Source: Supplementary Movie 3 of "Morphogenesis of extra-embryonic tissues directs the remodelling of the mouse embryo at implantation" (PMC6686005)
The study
The authors film and stain mouse embryos recovered around implantation and cultured outside the mother, to learn how the blastocyst changes shape. The trophectoderm is the outer extra-embryonic tissue: its polar part covers the epiblast, its mural part surrounds the blastocyst cavity. Earlier work had described polar cells moving towards the mural side before implantation.

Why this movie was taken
It follows trophectoderm cells at the implanting stage, for comparison with younger blastocysts. It shows one untreated E4.5 embryo carrying the Cdx2-GFP reporter, shown here in yellow. Cdx2 marks trophectoderm and its level is taken as a sign of its potency. There is one panel and one channel, with no tracking dots, clock, scale bar or pole labels in the frames seen. Frames are 10 min apart, 53 time points, about 8.7 h in all. Z-steps were 1 µm; how the stack was rendered for the movie is not stated.

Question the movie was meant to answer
How do the positions and Cdx2-GFP brightness of trophectoderm cells in different parts of the embryo behave over time at this stage?

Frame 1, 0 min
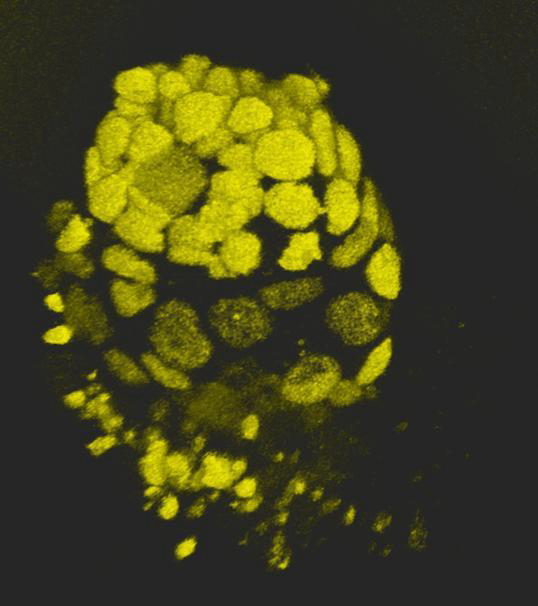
The trophectoderm of this E4.5 embryo is an epithelium whose two regions face different neighbours: polar cells cover the epiblast, while mural cells enclose the blastocyst cavity. Cdx2 is a nuclear transcription factor that maintains trophoblast identity, and in other work epiblast-derived Fgf4 sustains the stem state of the polar lineage (PMC10157138). From about E4.0 mural cells lower Cdx2, apparently prompted by uterine factors as well as position (PMC8967280), and then leave mitosis to enlarge as giant cells (PMC9425295).

With no pole labels, I infer that the polar trophectoderm is the crowded cap of bright Cdx2-GFP nuclei. Below it, probably in mural trophectoderm, nuclei are sparser and many are dimmer, though a few flattened ones at the edge stay bright. The boundary is fairly abrupt, so potency already seems regionalised, although nuclear depth also affects brightness. One large, dim, diffuse body within the cap may be a dividing cell whose reporter has spread through the cytoplasm; a fainter diffuse body in the mural wall could be another. The small bright fragments at the presumed mural end are too irregular to be intact nuclei, and may be dying-cell remnants or autofluorescent vesicles in giant cells.

The movie asks whether polar cells still cross into the mural region, as described before implantation, or stay put, and whether each region's Cdx2 level holds.

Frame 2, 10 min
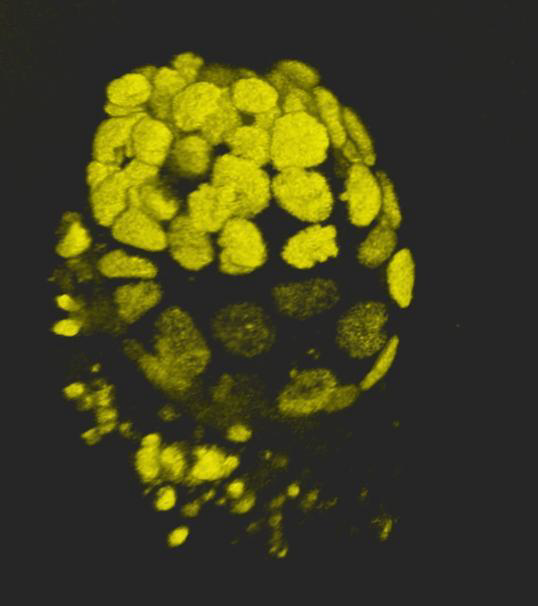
The large, dim body in the polar cap now looks like a cell that has divided, supporting the earlier guess. In its place are two smaller, partly dim bodies, one on the central side and one toward the cap's flank, with a dark gap between them. They are probably daughter nuclei: once the nuclear envelopes re-form, Cdx2-GFP is re-imported and the cytoplasm between them empties. Ten minutes is enough for a mouse cell to pass from metaphase to telophase, though the separation itself fell between frames, and a neighbour exposed by tilting could account for one of the bodies. If they are daughters, both should brighten as import finishes, and both still lie within the cap.

Neighbouring nuclei shift broadly while keeping their order, and some mural nuclei newly overlap, so the embryo probably tilted or changed shape slightly. No polar nucleus clearly enters the dim row below, and that row stays dim, leaving the regional Cdx2 difference intact.

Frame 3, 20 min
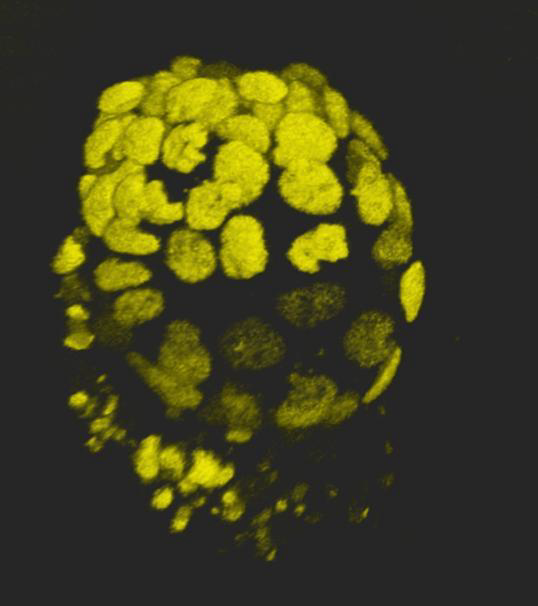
The dividing polar cell is completing mitotic exit, and both presumed daughters have regained nuclear Cdx2-GFP. The two bodies that were partly dim are now bright, sharp-edged and deeply lobed, with a darker gap between them. This fits the prediction of continuing re-import and makes a neighbour exposed by tilting less likely. The crumpled outline is typical of nuclei whose envelopes have just closed around still-compact chromosomes, and they should round up as they swell in G1. Brightening within 10 min is better explained by concentrating existing protein than by new Cdx2 synthesis. Both daughters look similarly bright, so the division gives no sign of unequal Cdx2 inheritance.

Both also remain within the polar cap, so this division has added a cell there without delivering one to the mural side. At the cap's border, another bright nucleus has become more deeply indented, perhaps also early G1, but its division was not seen. It stays above the mural nuclei, which remain dim.

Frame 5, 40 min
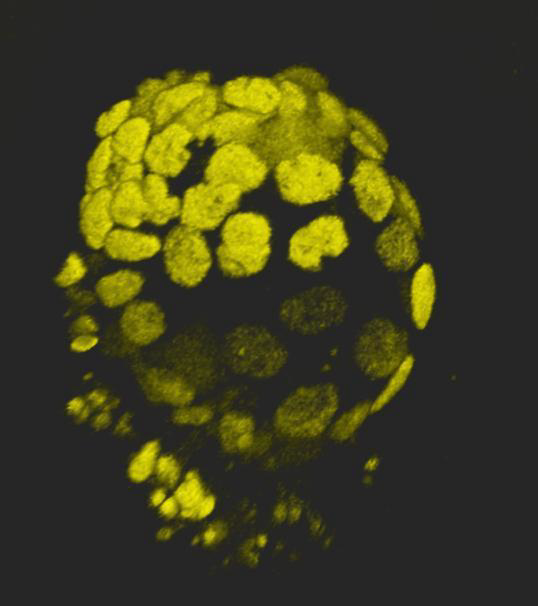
A second polar cell has entered mitosis. Its large, bright nucleus, beside the daughters' neighbours in the cap, gave way by 30 min to a wider, dimmer haze that persists at 40 min. This is expected when the nuclear envelope breaks down and Cdx2-GFP mixes into the cytoplasm, so the dimming reflects dilution, not loss of Cdx2. No separation is visible yet, and chromosomes are probably still aligning.

A mural cell may be doing the same: one moderately dim nucleus became a broad, faint haze over the same interval. If so, at least some mural cells still divide, though a nucleus moving deeper could look similar. Paired nuclei reappearing would settle it.

The earlier daughters are progressing into G1. The central-side one has filled out as predicted, while its sister remains lobed, so nuclear re-expansion is uneven. Both stay in the cap, and no bright polar nucleus crosses into the dim mural row.

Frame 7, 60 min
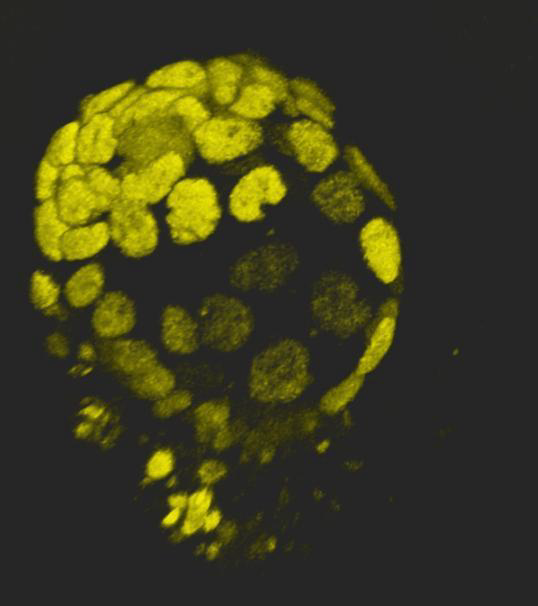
Divisions now add nuclei on both sides of the polar-mural boundary. The second polar mitosis finished by 50 min: its haze was replaced by two small, bright nuclei a short distance apart, so Cdx2-GFP was re-imported and the dimming was indeed dilution. Both nuclei remain in the cap at 60 min. A third polar cell, a neighbour with a full bright nucleus at 40 min, turned into a similar haze by 50 min and is still unseparated, probably in metaphase.

The faint mural haze also resolved by 50 min into two compact, moderately bright nuclei, best read as daughters. At least some mural cells are therefore still cycling, not yet committed to giant-cell endoreduplication. Their signal exceeds that of nearby dim nuclei, perhaps because they are smaller and the protein is concentrated.

Between 50 and 60 min cap and mural nuclei shifted together, keeping their order, so the embryo tilted; no polar cell visibly crossed.

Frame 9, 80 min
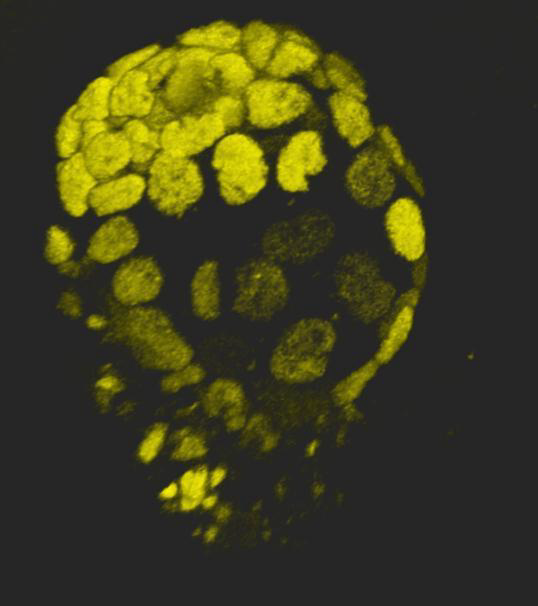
The third polar cell has probably just divided. Its Cdx2-GFP haze lasts through 70 min, so the reporter stayed dispersed for at least 20 min, as expected of metaphase. By 80 min the haze is replaced by a smaller, brighter body with a dark gap beside it, and a second, moderately bright body has appeared on the side toward the mural region. These are probably daughters starting to re-import Cdx2, although the tilt could have exposed the second. Both lie within the cap, so again division adds polar cells without exporting one.

A bright nucleus at the cap's border is still notched an hour after I suggested early G1; that is long for post-mitotic refolding, so a lobed interphase shape is now more likely. The nucleus beside it along the border has filled out into a rounder shape.

Cap and mural nuclei swing the same way, the cap moving furthest, which indicates the whole embryo turning rather than cell migration. Their order holds, and the mural row stays dimmer overall.

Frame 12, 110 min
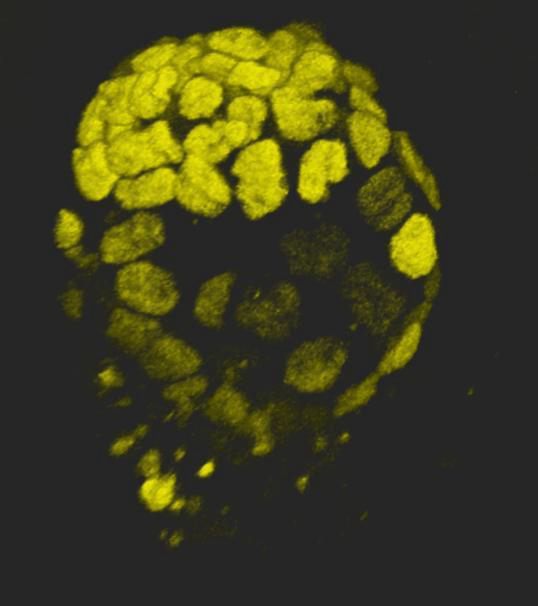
The third polar division is now well supported, and its products are entering interphase inside the cap. By 90 min the haze has condensed into a small, bright, rounded nucleus, as expected when a re-formed envelope concentrates Cdx2-GFP, and by 110 min it is slightly larger. The presumed sister, on the side toward the mural region, first merges in outline with an elongated bright neighbour, then appears as a separate round nucleus by 110 min. Because that neighbour hides it, the pairing is probable, not certain.

One broad mural nucleus resolves gradually into two dim ones. They were probably overlapping cells uncovered as the embryo turned, since no dispersed-reporter phase came first. The cap and the far mural end shift in opposite directions, which fits rotation of the whole embryo.

No polar nucleus crosses the border. The front mural nucleus nearest the flank has lost roughly 40% of its weak Cdx2-GFP since 80 min, and the one just below the cap is fainter than at 60 min, while cap brightness is unchanged. Uniform bleaching therefore does not explain the fall; declining mural Cdx2 might, although spreading or turning of these nuclei could contribute.

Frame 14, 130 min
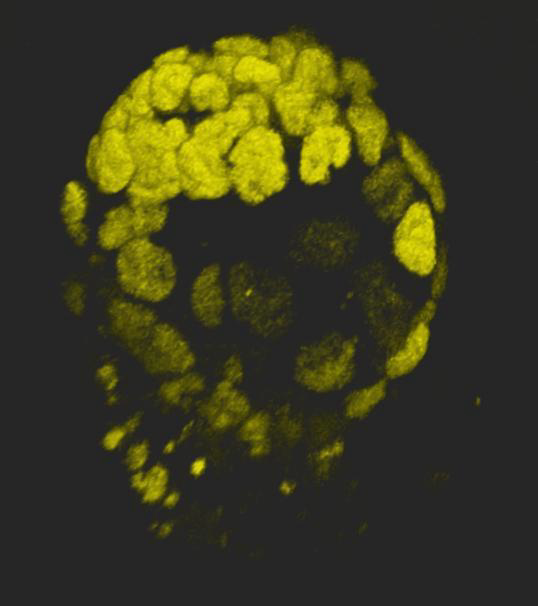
The polar trophectoderm is packing more tightly in projection. Along one flank, border nuclei that were separated from the row behind them at 110 min overlap it by 130 min, mostly in the last 10 min. The nuclei along this border shift toward the pole, while the cap's outer contour draws in. Crowded cells growing taller or contracting together could do this, but many mural nuclei move the same way, so further tilting probably explains much of it. Persistence after the embryo settles would favour real compaction.

A dim, grainy body beside a bright cap nucleus has brightened by 130 min, either through Cdx2-GFP re-import after an unseen mitosis or because tilting exposed it. Just across the border, an oval mural nucleus becomes bilobed without a dispersed-reporter phase, so overlapping nuclei or folding fit better than division.

No polar nucleus visibly enters the mural row. In that row, a front nucleus carrying a small bright speck spreads out and its Cdx2-GFP falls to about half, while the cap barely changes; flattening, turning and falling Cdx2 are all possible. At the mural end, the bright clump breaks into smaller pieces, consistent with a disintegrating dead cell.

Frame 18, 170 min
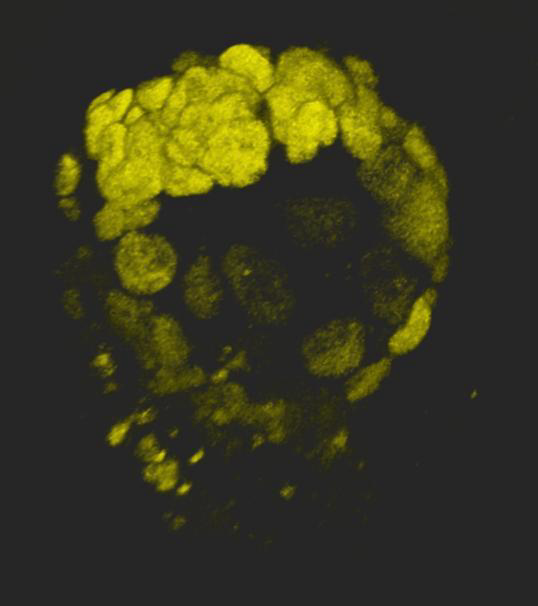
A bright trophectoderm cell on the flank, just beyond the cap, has entered mitosis. Its compact nucleus persists through 150 min; by 160 min a broader, dimmer haze occupies that place and remains unseparated at 170 min. As in the earlier cap divisions, this fits nuclear envelope breakdown diluting Cdx2-GFP into the cytoplasm, so its dimming is not lost potency. If the cell is mural, as its position suggests, high Cdx2 and cycling coexist outside the cap. Two nuclei should re-form soon.

The polar cap packs further: the gap between its nuclear rows narrows steadily and is nearly closed by 160 min, while its outer contour flattens along one flank. Mural nuclei drift toward the pole, and a bright cap nucleus moves to the outer rim, so rolling contributes, but compaction or contraction remains plausible. The border nucleus's notch disappears by 150 min and a lobed outline returns by 170 min, which suggests viewing angle or overlap rather than G1 refolding. No polar nucleus visibly joins the dim mural row.

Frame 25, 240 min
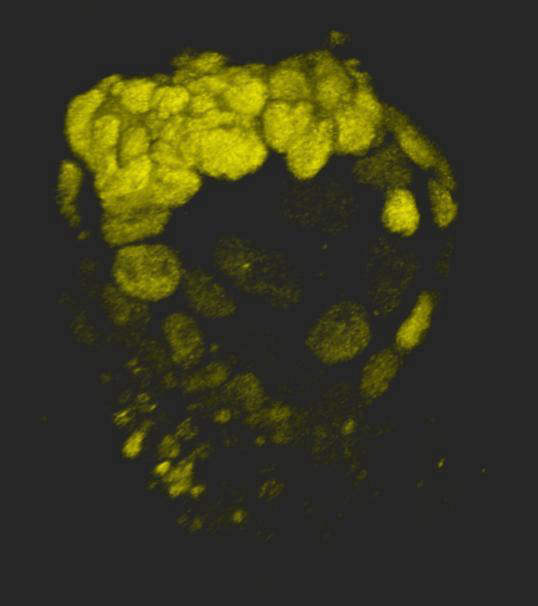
The flank cell has completed mitosis outside the cap, as predicted, so mural trophectoderm can gain cells locally without polar import. Its Cdx2-GFP haze lasts through 180 min. By 190 min two compact, equally bright daughters lie almost touching, and by 200 min they have separated. The inner daughter then stays brighter than the one at the rim; since they began alike, depth or viewing angle is likelier than unequal Cdx2 inheritance.

Further along the mural rim, another bright nucleus broadens and dims at 190-200 min, then is compact and bright again by 230 min. This suggests reporter dispersal and re-import through mitosis, but a second daughter is not resolved. Within the cap, a dim haze among elongated nuclei from 220 min may be a further mitosis.

The cap stays crowded and becomes flatter and broader. No polar nucleus visibly crosses. Meanwhile the Cdx2 difference steepens: two front mural nuclei that do not divide fall to about a third of their 170 min signal, whereas the cap loses only a few per cent and the mural nucleus at the opposite border holds its level. So selective bleaching of the whole embryo is not the cause, and declining Cdx2 in those cells is plausible, though viewing angle still matters.

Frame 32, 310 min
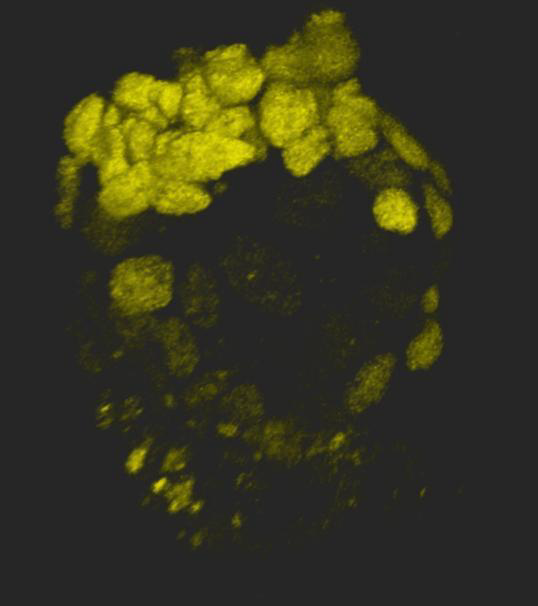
Division now spans the cap, its border and the mural trophectoderm. At the outer edge of the cap, a cell's Cdx2-GFP becomes hazy by 260 min and fills a large dome bulging outward by 280 min, probably one or more rounded mitotic cells. A compact brighter patch at its tip at 310 min may be a daughter nucleus starting re-import. At the cap's flank border, a moderately bright nucleus gives way abruptly to a faint haze at 290 min, so envelope breakdown is likelier than Cdx2 loss.

In the mural rim, a dim nucleus disperses by 250 min, returns compact at 290 min and then elongates and enlarges, as expected in G1, though its sister is unseen. A round mural nucleus nearby vanishes between 280 and 290 min; mitosis is probable, but unconfirmed until daughters appear. The rim cell suspected of dividing earlier now shows a small second nucleus beside it, possibly its sister.

The bright inner flank daughter rounds up and stays put. No polar nucleus visibly crosses, so mural proliferation looks local.

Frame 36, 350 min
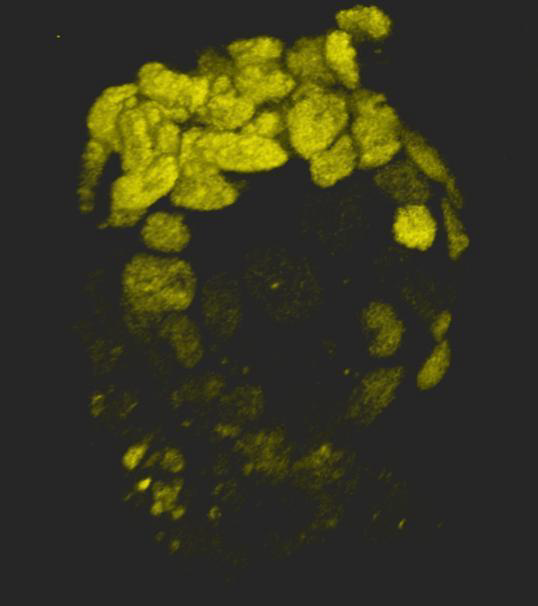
Three of the cells suspected of mitosis have now re-formed nuclei, one of them right at the polar-mural boundary. At the cap's flank, the haze left by the dividing border cell clears by 320 min, and Cdx2-GFP concentrates in a bright extension of the border row. This hooks downward at 330 min, and by 340 min a small round nucleus stands apart on the mural side, dimmer than the cap. It is probably a daughter; its sister may be the dim piece tucked under the cap. Division at the border could thus place a cell across it without long-range migration, though an existing nucleus sliding out is possible.

The outer dome's haze resolves into two bright nuclei at 330 min, which then move apart. The tip patch preceded this, so their pairing is probable only.

In the mural wall, a compact nucleus reappears at 320 min near where one vanished and expands into a crescent, supporting local mitosis; no sister is clear.

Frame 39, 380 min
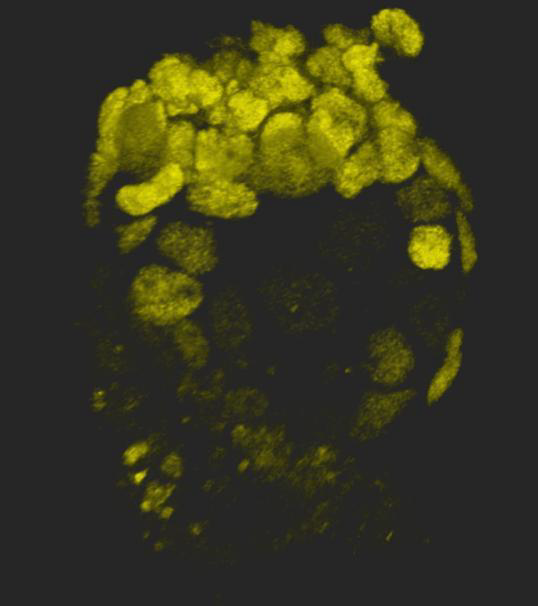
Two more polar cells enter mitosis almost together, one in the middle of the cap's lower border and one near its flank. The border cell's elongated nucleus persists at 360 min, but by 370 min its Cdx2-GFP is a broad haze, which becomes a large dome bulging toward the mural side at 380 min. The flank cell forms a smooth, dim oval over the same frames. Envelope breakdown and mitotic rounding explain both; neither has separated, so the bulge is not yet a crossing.

The presumed daughter below the border swells and dims, as expected if G1 expansion dilutes a fixed amount of Cdx2, and its possible sister emerges from under the cap by 380 min. Both may therefore lie on the mural side, though the cap's sideways shift helps uncover the second.

The mural crescent fills into an oval, fitting G1 expansion. The two rim nuclei merge into one elongated outline, weakening my suggestion that they were sisters.

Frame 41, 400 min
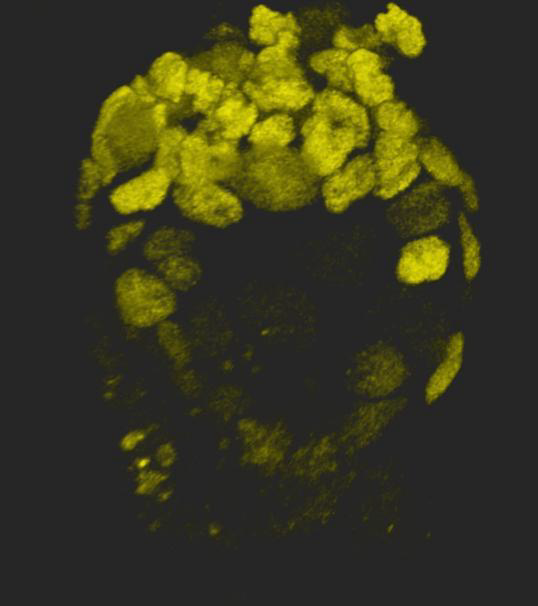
The two polar cells that rounded up last are still in mitosis, their chromosomes probably still aligning. The border cell's Cdx2-GFP has been dispersed since 370 min, and it remains one broad dome at 400 min. The flank cell likewise stays a smooth, dim body and becomes rounder. The bright nucleus on the dome's polar side separates from it, but the dome has not split, so this is more likely a neighbour than a daughter. The dome moves mural-ward only about as far as its border neighbours, so it is not crossing.

Below the border, one dim mural nucleus becomes bilobed by 390 min and two stacked nuclei by 400 min. No bright, dispersed phase came first, so turning probably uncovered an overlapping pair; this corrects my G1 reading, since overlap could explain that swelling.

The bright flank daughter enlarges without obvious dimming, so growth there does not yet bring Cdx2 loss. Front mural nuclei shift together while the rim barely moves, supporting rotation rather than migration.

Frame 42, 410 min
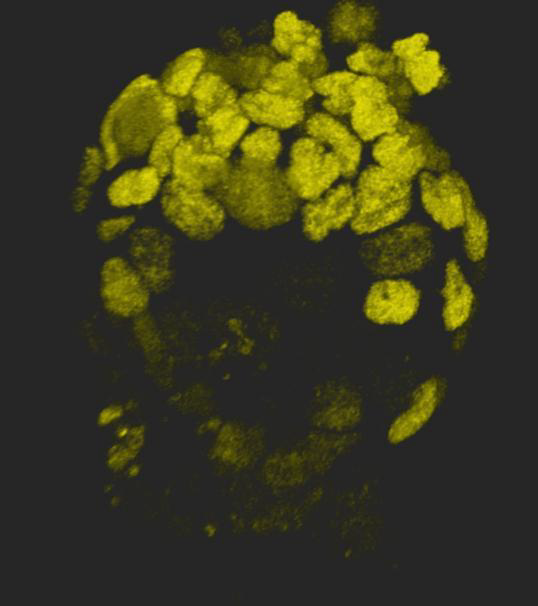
The two rounded polar cells remain in mitosis. The border cell's Cdx2-GFP has now been dispersed for about 40 min, longer than the 10-30 min of the first cap divisions, though the outer dome had also stayed hazy for about an hour. Its own dome is rounder but undivided. Slow chromosome alignment is one possible reason; a division hidden in depth is another. The flank cell also stays smooth and dim, hugged by brighter neighbouring nuclei. Beyond the cap's outer edge, a faint haze has become a separate, dim rounded body, perhaps another mitotic cell or one loosening from the cap.

The embryo has swung as a whole: polar nuclei shift toward one flank, that flank's nuclei move mural-ward, and the mural end swings the opposite way. The bright flank daughter therefore travels with the dim nucleus above it, so its displacement is not evidence of migration, and it keeps high Cdx2.

Turning also changes which nuclei overlap. The stacked mural pair merges back into one outline, supporting overlap over division. A ring-like polar outline opens into a crescent beside a notched nucleus without a dispersed phase, so these are probably neighbours. No polar nucleus visibly crosses the border.

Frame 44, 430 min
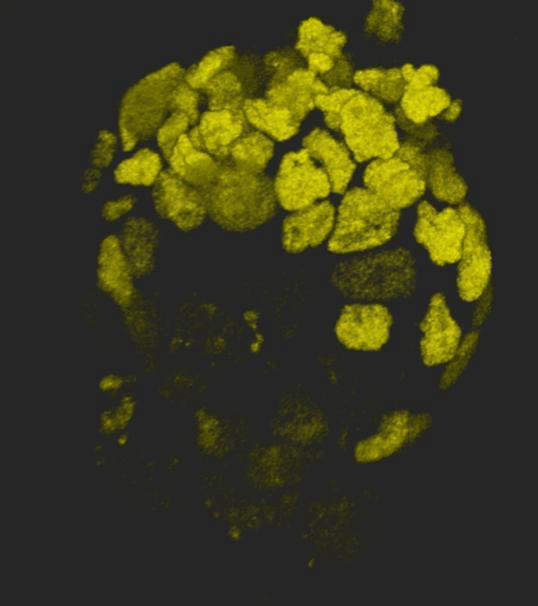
The embryo turns again, mostly after 420 min, and much of the apparent cell movement belongs to that turn. One flank swings mural-ward as the other rises. New dim nuclei emerge along the descending rim, where a thin nucleus broadens, while a nucleus on the opposite rim narrows, so the embryo is probably also rolling about its long axis. Gaps open between polar nuclei, meaning some earlier crowding depended on viewing angle, which weakens my compaction reading.

The border cell remains one undivided dome, with Cdx2-GFP dispersed for about 60 min. Delayed or arrested mitosis is now a stronger possibility. A smooth, dim patch appears on its polar side, but could be another cell. The flank cell also stays hazy without separating. At the cap's outer edge, one bright nucleus has become deeply lobed and a small Cdx2-GFP fragment lies beside it; a faulty division, nuclear breakup or a neighbour exposed by the turn could each explain this.

The crescent and notched nucleus separate cleanly, confirming neighbours. Through the turn, the bright flank daughter and the dim nucleus beside it keep their contrast, suggesting a real Cdx2 difference between adjacent mural cells. No polar nucleus visibly crosses.

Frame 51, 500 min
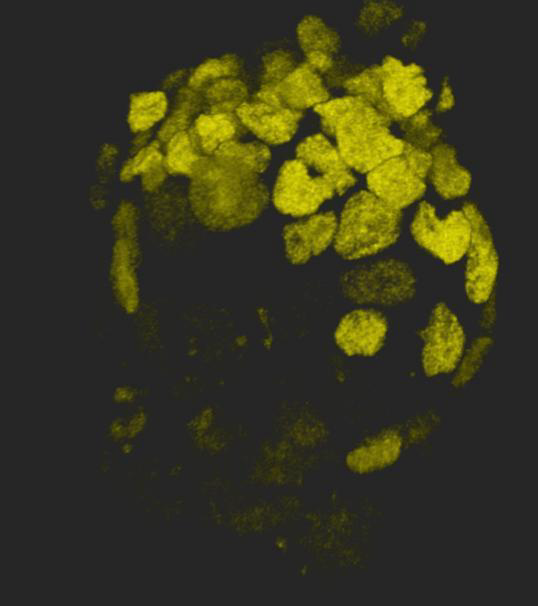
The flank polar cell appears to leave mitosis at last, while the border cell still does not. The flank cell's dispersed Cdx2-GFP draws into a smaller round haze by 460 min, and a compact, bright nucleus sits there by 470 min, as expected if a re-formed envelope is re-importing the reporter. No sister is resolved, so rolling could instead have exposed a neighbour. It remains at the cap's flank. Beyond the outer edge, the dim body is seen as two small bodies from 440 min, possibly a division among loosely attached cells.

The border dome is undivided after about 130 min. Dispersal lasted 10-30 min in the first cap divisions, about 60 min in the outer dome and at least 90 min in the flank cell, so mitosis seems to lengthen as filming goes on. Strong blue light prolongs mitosis in human cells (PMC10620154), making light or culture stress plausible. The dome's flank-side neighbour fades mostly between 470 and 480 min, when a bright outer-edge nucleus also dims sharply but central nuclei do not; loss of signal from deeper cells fits better than mitosis.

Two bright nuclei, one in the cap and one at its border, deepen their notches without dispersing, so folding or turning fits better than division. The bright flank daughter and its dim neighbour keep their Cdx2 contrast, and no polar nucleus visibly crosses.

